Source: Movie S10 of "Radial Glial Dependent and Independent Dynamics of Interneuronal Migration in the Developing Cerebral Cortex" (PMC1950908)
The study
The authors film interneurons that come from the ganglionic eminence as they move through the embryonic cerebral wall, together with radial glia, and ask what, if any, influence radial glia have on their migration.

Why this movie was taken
It is one of several close-ups of an interneuron and a radial glial cell soma in the ventricular zone. It shows a living coronal slice (200 µm) of embryonic day 16 cortex from a Dlx5/6-cre-IRES-EGFP mouse, with no other treatment than electroporation. Green (EGFP) marks interneurons generated in the ganglionic eminence; red (DsRed2 from the BLBP promoter, electroporated) marks some, but not all, radial glia. Single panel, confocal, 20x objective. The yellow arrowhead marks the interneuron to follow. Total time 6.5 h over 41 frames, so about 10 min per frame if evenly spaced. No clock or scale bar is printed, and the orientation is not labelled.

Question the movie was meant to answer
How do the marked interneuron and the radial glial cell behave before, during and after any contact between them?

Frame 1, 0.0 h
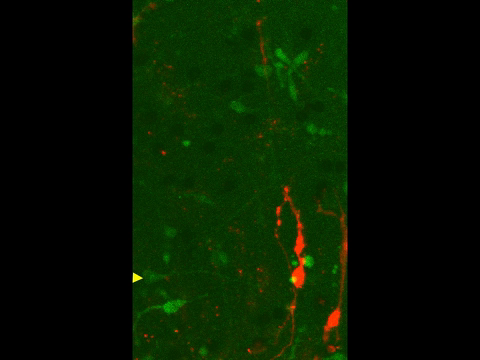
This is the germinal wall of the embryonic cortex, where two cell types from different birthplaces meet. Radial glia are the local progenitors: each keeps its soma in the ventricular zone, anchors a short process at the ventricle and sends a long fibre toward the pia, which newborn excitatory neurons are known to climb. Interneurons instead arrive tangentially from the ganglionic eminence. Each extends a leading process that samples its surroundings, then pulls its nucleus forward in steps. The experiment asks whether meeting a radial glial soma changes an interneuron's course or speed, and whether the glial cell responds.

At the start, the marked EGFP interneuron is well separated from the DsRed2-labelled glia. Its dim soma tapers into a thin process that points across the tissue toward them, so it is probably headed that way. A brighter interneuron nearby has processes at both ends, also lying across the radial axis. The DsRed2 somata sit at one end of the field with fibres running along its length, so the ventricle is probably on that side. Rounded EGFP profiles already abut or overlap the central glial soma, but one frame cannot show whether they are migrating cells or truly touch it. Because only some glia express DsRed2, the apparently empty path ahead surely contains unlabelled ones.

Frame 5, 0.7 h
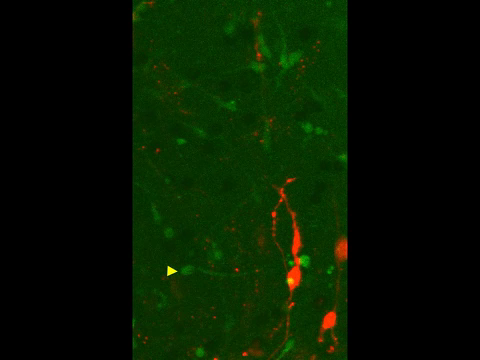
The marked interneuron is migrating actively toward the central radial glial soma. Its leading process stays stretched ahead and the soma follows, covering nearly three soma lengths in 40 minutes. The soma advances most in the first ten minutes and then more slowly, which fits nucleokinesis, where actomyosin and microtubule motors are known to move the nucleus in bouts. The process still ends short of the glia, so contact cannot explain this pace.

Its brighter neighbour moves the opposite way, with a sudden jump before leaving the field. Opposed travel rules out tissue drift and suggests each interneuron follows its own polarity or local cues.

The rounded EGFP profiles hold their places beside the glial soma and show no leading process, so they are probably stationary cells or remnants. The glial soma also stays put, but the DsRed2 process above it remodels its tip into a fork, showing that labelled cells are motile before the interneuron arrives.

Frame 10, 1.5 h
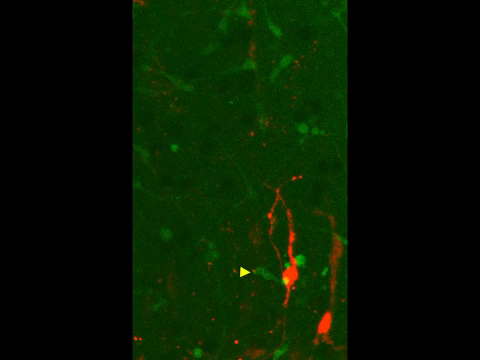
The marked interneuron reaches the central radial glial cell with its leading process and steers its soma after it. The soma advances steadily, about one length per ten minutes, so the stepwise pace I suggested earlier is not apparent here. By 1.1-1.3 h the process splits near the glia: one branch points toward the neck above the glial soma, the other toward its lower flank. By 1.5 h only the lower branch remains visible, and the shorter, thicker cell has tilted along it. Branch selection of this kind is known to set interneuron direction, with the nucleus following the stabilised branch. Glial adhesion could favour that branch, but at this resolution apparent contact might be overlap in depth.

The process tip's arrival brings no evident slowing. The glial soma stays in place and becomes rounder, while its lower process thickens by 1.0 h, before clear contact, so the interneuron need not be the cause. A neighbouring DsRed2 soma also elongates without the marked cell touching it.

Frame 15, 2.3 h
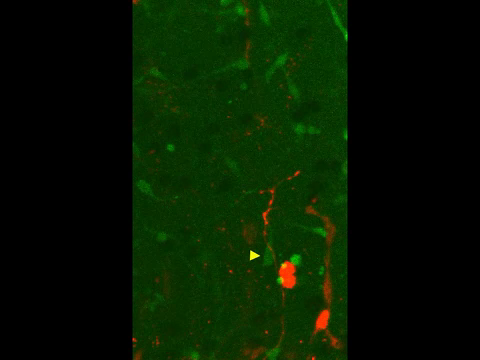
The central DsRed2 cell divides while the interneuron stalls beside it and turns. The DsRed2 cell keeps both thick processes until 1.8 h, withdraws them, becomes a sphere by 2.1 h and is two daughters by 2.3 h, stacked along the radial axis. Its rounding at 1.5 h was therefore probably mitotic entry. The thin beaded fibre beside it stays labelled without a break above the cell throughout, and a fainter continuation runs past the sphere toward the ventricle; the earlier "fork" was probably where the thick process crossed this fibre. Radial glia are known to keep their fibre through mitosis (PMC5290330), so it may be the dividing cell's own. If it belongs to a neighbour instead, a cell that loses its processes and divides apparently away from the ventricle looks more like an intermediate progenitor. These frames cannot separate the two.

The interneuron's soma barely advances until 2.1 h. Its lower branch, which I had taken as selected, retracts by 1.9 h as a new upward branch appears; by 2.3 h the soma has followed, turning radially along the thin fibre. That fibre could be its new substrate. Contact might have promoted the division, but mitotic preparation normally takes hours, so coincidence remains plausible.

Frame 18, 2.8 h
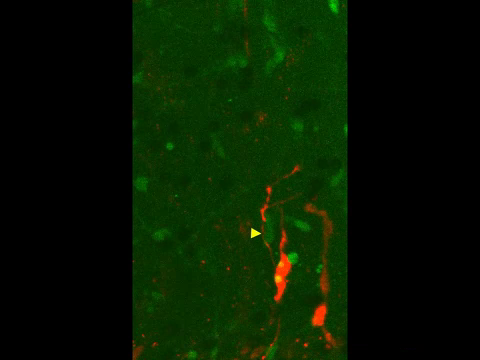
The interneuron turns radially and slides along the thin DsRed2 fibre, then slows. At 2.4 h its soma straddles the fibre; by 2.6 h it lies elongated on the other side, between that fibre and a process regrowing from the divided cell, and by 2.8 h it has barely advanced further. As it passes, the fibre sends out an oblique side branch just ahead of it, barely a stub at 2.3 h and about two interneuron soma lengths long by 2.8 h. Radial glial processes are known to form dynamic extensions along their length (PMC7822038), so the interneuron need not have caused this. Adhesion to the fibre could guide its path, though a neighbouring interneuron moves away from a thicker DsRed2 process without turning along it, so glial proximity alone does not dictate radial travel.

The divided cell becomes bipolar again within half an hour. A faint thread toward the pia appears at 2.4 h, then lengthens and thickens outward from the soma along the route of the lost thick process, while a blunt process grows toward the ventricle. Stepwise lengthening after complete disappearance suits regrowth, although an inherited process refilling with DsRed2 could look similar, so the thread does not settle which kind of progenitor divided. The two daughters can no longer be told apart, so one or both may be extending these processes.

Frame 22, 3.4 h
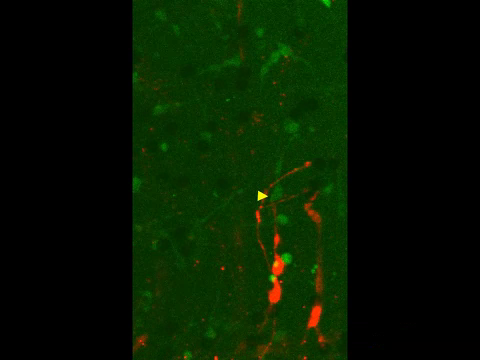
The interneuron continues toward the pia in a clear pause-and-jump rhythm, like the stepwise nucleokinesis I first expected. Its soma stays elongated between the two thin DsRed2 fibres until 2.9 h, becomes compact and jumps forward by 3.2 h behind a newly visible radial leading process, then pauses. The soma has passed the fibre's oblique side branch but stops just short of the main fibre, where that fibre bends aside; only the leading process crosses the bend and points straight on. The fibre I proposed as its substrate therefore does not set its heading here, although unlabelled radial fibres could carry it.

Its neighbour extends a process toward the divided cell's pial thread, pulls its soma after it by 3.2 h and rounds up beside the thread by 3.4 h. It may be pausing there, but shows no radial turn yet.

The daughters are distinguishable again: the lower soma fills out by 3.2 h, joined to the upper by a narrow neck. The upper lies on the pial thread, the lower on a faint ventricular process, suggesting unequal inheritance or regrowth. Because the interneuron has moved on, their separation does not need its continued contact.

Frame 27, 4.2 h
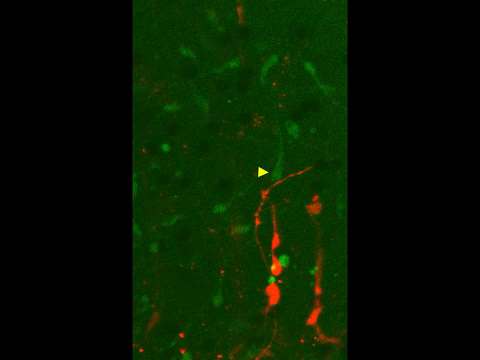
The marked interneuron keeps its radial course in pause-and-jump steps and crosses the last labelled fibre. Its soma barely advances until 3.7 h while its leading process swells on the far side of the bent DsRed2 fibre; by 3.9 h the soma has jumped into that place. Interneurons are known to move this way, swelling the leading process before the cell body enters it (PMC7642122). It then halts with its rear close against the fibre until 4.2 h, its long leading process aimed at the pia. The fibre may hold it briefly, but ordinary rests between nuclear steps last about as long. The process ahead has no DsRed2 fibre alongside, so it must be holding its polarity by other means, perhaps unlabelled glia or diffusible cues.

The interneuron that paused at the pial thread does not turn radially. It elongates, crosses the thread by 3.7 h and then the second fibre, leaving both behind by 4.2 h. Glial encounters thus have different outcomes, probably depending on each interneuron's own state. A third interneuron follows its oblique leading process toward the same fibres, then pauses short of them.

The daughters now look separate. The upper keeps the pial-side process, while the lower turns irregular and lobed, perhaps remodelling its surface. The neighbouring DsRed2 cell also extends a bent ventricular process without the marked interneuron nearby, so such remodelling needs no contact with it.

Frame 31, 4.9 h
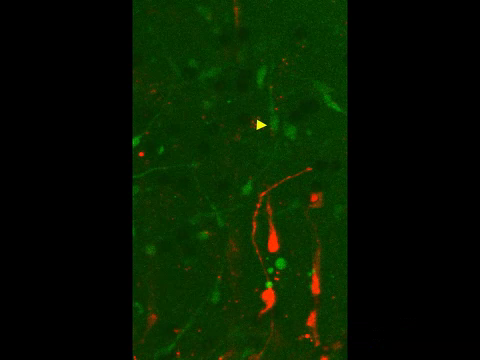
The upper daughter of the division now migrates toward the pia by nucleokinesis. The swelling on its pial-side process persists until 4.4 h; by 4.5 h it has filled as the soma empties into it, leaving a thin tail beside the larger EGFP profile that is withdrawn by 4.9 h. A swelling ahead of the nucleus followed by rear retraction is typical of migrating neurons, so this is probably a newborn neuron or an intermediate progenitor.

Its departure exposes the long beaded fibre running down to the top of the lower daughter. This fibre stayed labelled through the division, so the mother may have kept it and passed it to the lower daughter. In rodent cortex the daughter that remains a progenitor is known to inherit the fibre (PMC7822038), which would fit an asymmetric radial glial division, though overlap in depth remains possible. The fibre is also remodelling: its side branch is gone by 4.7 h, and its labelled far end, which lay near the bend at 0.0 h, now stops about three soma lengths beyond it, so contact with the pia is not shown. The EGFP profiles stay behind, so they are not carried by the departing cell.

The marked interneuron waits against the fibre until 4.4 h, edges off it by 4.5 h, then advances in two quick steps along its radial leading process, which again swells ahead of the soma first. It is far from the daughters, so the upper one's movement needs no ongoing contact with it. The third interneuron resumes its oblique path toward the fibre.

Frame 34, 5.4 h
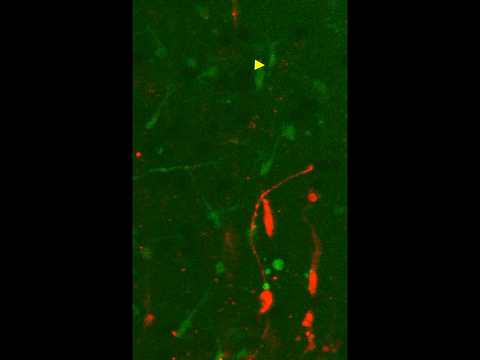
The marked interneuron keeps heading for the pia. Its soma makes its longest jump in the first ten minutes, slows, then moves again. On the way it passes close beside a stationary EGFP interneuron without turning, so its polarity survives encounters with its own kind too.

The third interneuron passes just outside the bend of the long DsRed2 fibre by 5.0 h and steers more toward the pia. Its leading process, roughly 50 degrees off the radial axis at 4.1 h, is only about 30 degrees off by 5.2 h and reaches a rounded EGFP cell. It neither stops at the fibre nor follows it, so the fibre, the EGFP cell or an unseen cue could have drawn the turn.

The upper daughter continues nucleokinesis. Its soma slides into the pial-side process, which shortens and thickens from 5.0 h while its tip stays near the fibre's bend; by 5.4 h the cell is a compact spindle. The nucleus is probably catching up with an anchored process, and the sister's fibre may be its guide, though overlap in depth remains possible.

The lower daughter keeps the fibre but withdraws its hooked ventricular-side extension to a stub, and does not migrate. The sisters' behaviours are diverging, as expected of asymmetric fates. Meanwhile a faint EGFP profile, probably another interneuron, crosses the upper daughter's process and overlaps the fibre by 5.2 h without any visible glial response.

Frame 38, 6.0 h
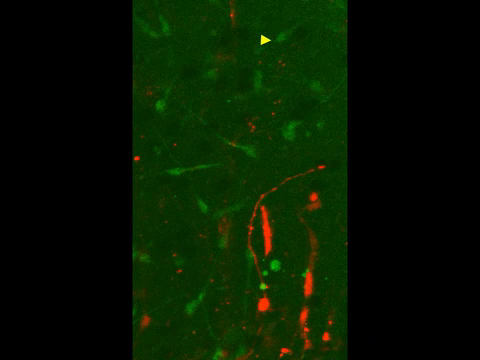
The upper daughter reverses polarity and migrates back toward the ventricle. While its soma stays near the bend in the long fibre, it grows a ventricular-side process by 5.7 h that swells at its end by 5.9 h; the soma then fills that process by 6.0 h as the opposite end withdraws from the bend. The pial advance I described was therefore not a lasting commitment. In other work, newborn cortical neurons make such retrograde excursions before climbing.

The lower daughter pulls in its stub and rounds up, still joined to its fibre. A second mitosis under four hours after the first is unlikely, so this is probably ventricular-process retraction.

The marked interneuron bends its leading process at 5.5 h, and its soma follows obliquely by 5.7 h, with no labelled glia nearby. Meanwhile the faint EGFP interneuron turns and slides ventricle-ward beside the fibre, opposite to the marked cell's earlier course. If the fibre offers a substrate, it probably does not dictate direction.

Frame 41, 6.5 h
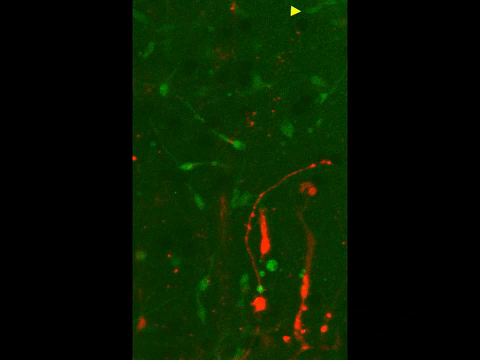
The marked interneuron keeps its oblique heading past the labelled glia, advancing in two steps until 6.3 h, then pausing as an elongated spindle. Over the movie it turned radially beside the dividing DsRed2 cell, travelled among labelled fibres, held its course for about an hour after leaving them, then veered again. Contact may have prompted the first turn but did not fix later direction.

The upper daughter's return toward the ventricle stalls. Its cell body gathers at the ventricular end by 6.3 h, leaving a tapering pial tail and a fine process ahead. The nucleus has probably moved into that end, so the reversal is real but brief.

The lower daughter remains one cell and becomes angular, with small side protrusions. It is remodelling its surface, and no second mitosis appears. The long fibre still runs down to it, while the fibre's labelled far end has kept lengthening obliquely, now about five soma lengths past the bend; this looks like a growing process, although a fibre entering the focal plane would look similar. The sisters' differing behaviour still suits an asymmetric glial division, though fate is untested.

The faint EGFP interneuron continues ventricle-ward, then slows by 6.3 h, now slightly apart from the fibre, so it does not need that fibre as a continuous track.

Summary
Radial glia divide in the ventricular zone and send fibres toward the pia, while interneurons from the ganglionic eminence migrate among them by extending leading processes and moving the nucleus after them. The marked interneuron approached a DsRed2 cell from 0.0 h, and its leading process reached that cell by about 1.1-1.5 h. Its soma then stalled beside the cell, which withdrew its thick processes, rounded and divided by 2.3 h, while a thin beaded fibre beside it stayed labelled throughout. The interneuron replaced its ventricle-directed branch with a pial one and turned radially along that fibre. It continued toward the pia in pauses and jumps, crossed the bent fibre by 3.9 h, left it after 4.5 h and veered obliquely after 5.5 h. The daughters separated between 3.2 and 4.2 h. The upper migrated toward the pia until about 5.4 h, then back toward the ventricle and stalled. The lower stayed, apparently joined to the beaded fibre, and lost its ventricular-side extension. This suits an asymmetric radial glial division, although neither daughter's fate was tested.

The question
The movie answers this partly. Before contact, the interneuron travels across the radial axis and the DsRed2 soma holds its place (0.0-0.7 h). During apparent contact (1.1-2.3 h), the interneuron branches, stalls and turns radially while the DsRed2 cell rounds and divides; the 2.3 h frame shows both. Afterwards, the interneuron goes toward the pia (3.4 and 5.4 h), then obliquely (6.5 h), while the daughters diverge. The sequence is clear, but cause is not. Overlap in depth could mimic contact, mitotic preparation probably preceded it, and rounded EGFP profiles already lay against the DsRed2 soma at 0.0 h. Other interneurons met the labelled fibres with different outcomes: one crossed without turning radially, and one passing the bend steered more toward the pia.

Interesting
First, the dividing cell lost its thick processes, but the thin fibre that later leads to the lower daughter never lost its label. Radial glia are known to keep their fibre through mitosis (PMC5290330), so it may be the mother's own; it could also be a neighbour's, overlapping. I am moderately unsure. The fibre itself changed, putting out a side branch from 2.3 h that was gone by 4.7 h and lengthening obliquely at its far end, so contact with the pia is not shown. Membrane-targeted label in thin optical sections, followed by Pax6, Tbr2 and neuronal staining, would test continuity and fate.

Second, the upper daughter reversed after reaching the fibre's bend (5.4-6.5 h). The reversal is clear; its meaning as a newborn neuron's retrograde excursion is a guess. Longer imaging with a centrosome and nuclear marker would show whether polarity flips and whether the cell climbs again.

Third, interneurons near labelled fibres chose different courses: the marked cell turned radially, one crossed, one passed the bend and steepened toward the pia, another slid ventricle-ward. Cell-intrinsic state, other interneurons or unlabelled glia could explain this. The variety is fairly certain, its cause is not. Labelling all glia, comparing many encounters with matched non-encounters, and disrupting candidate adhesion molecules would test it.

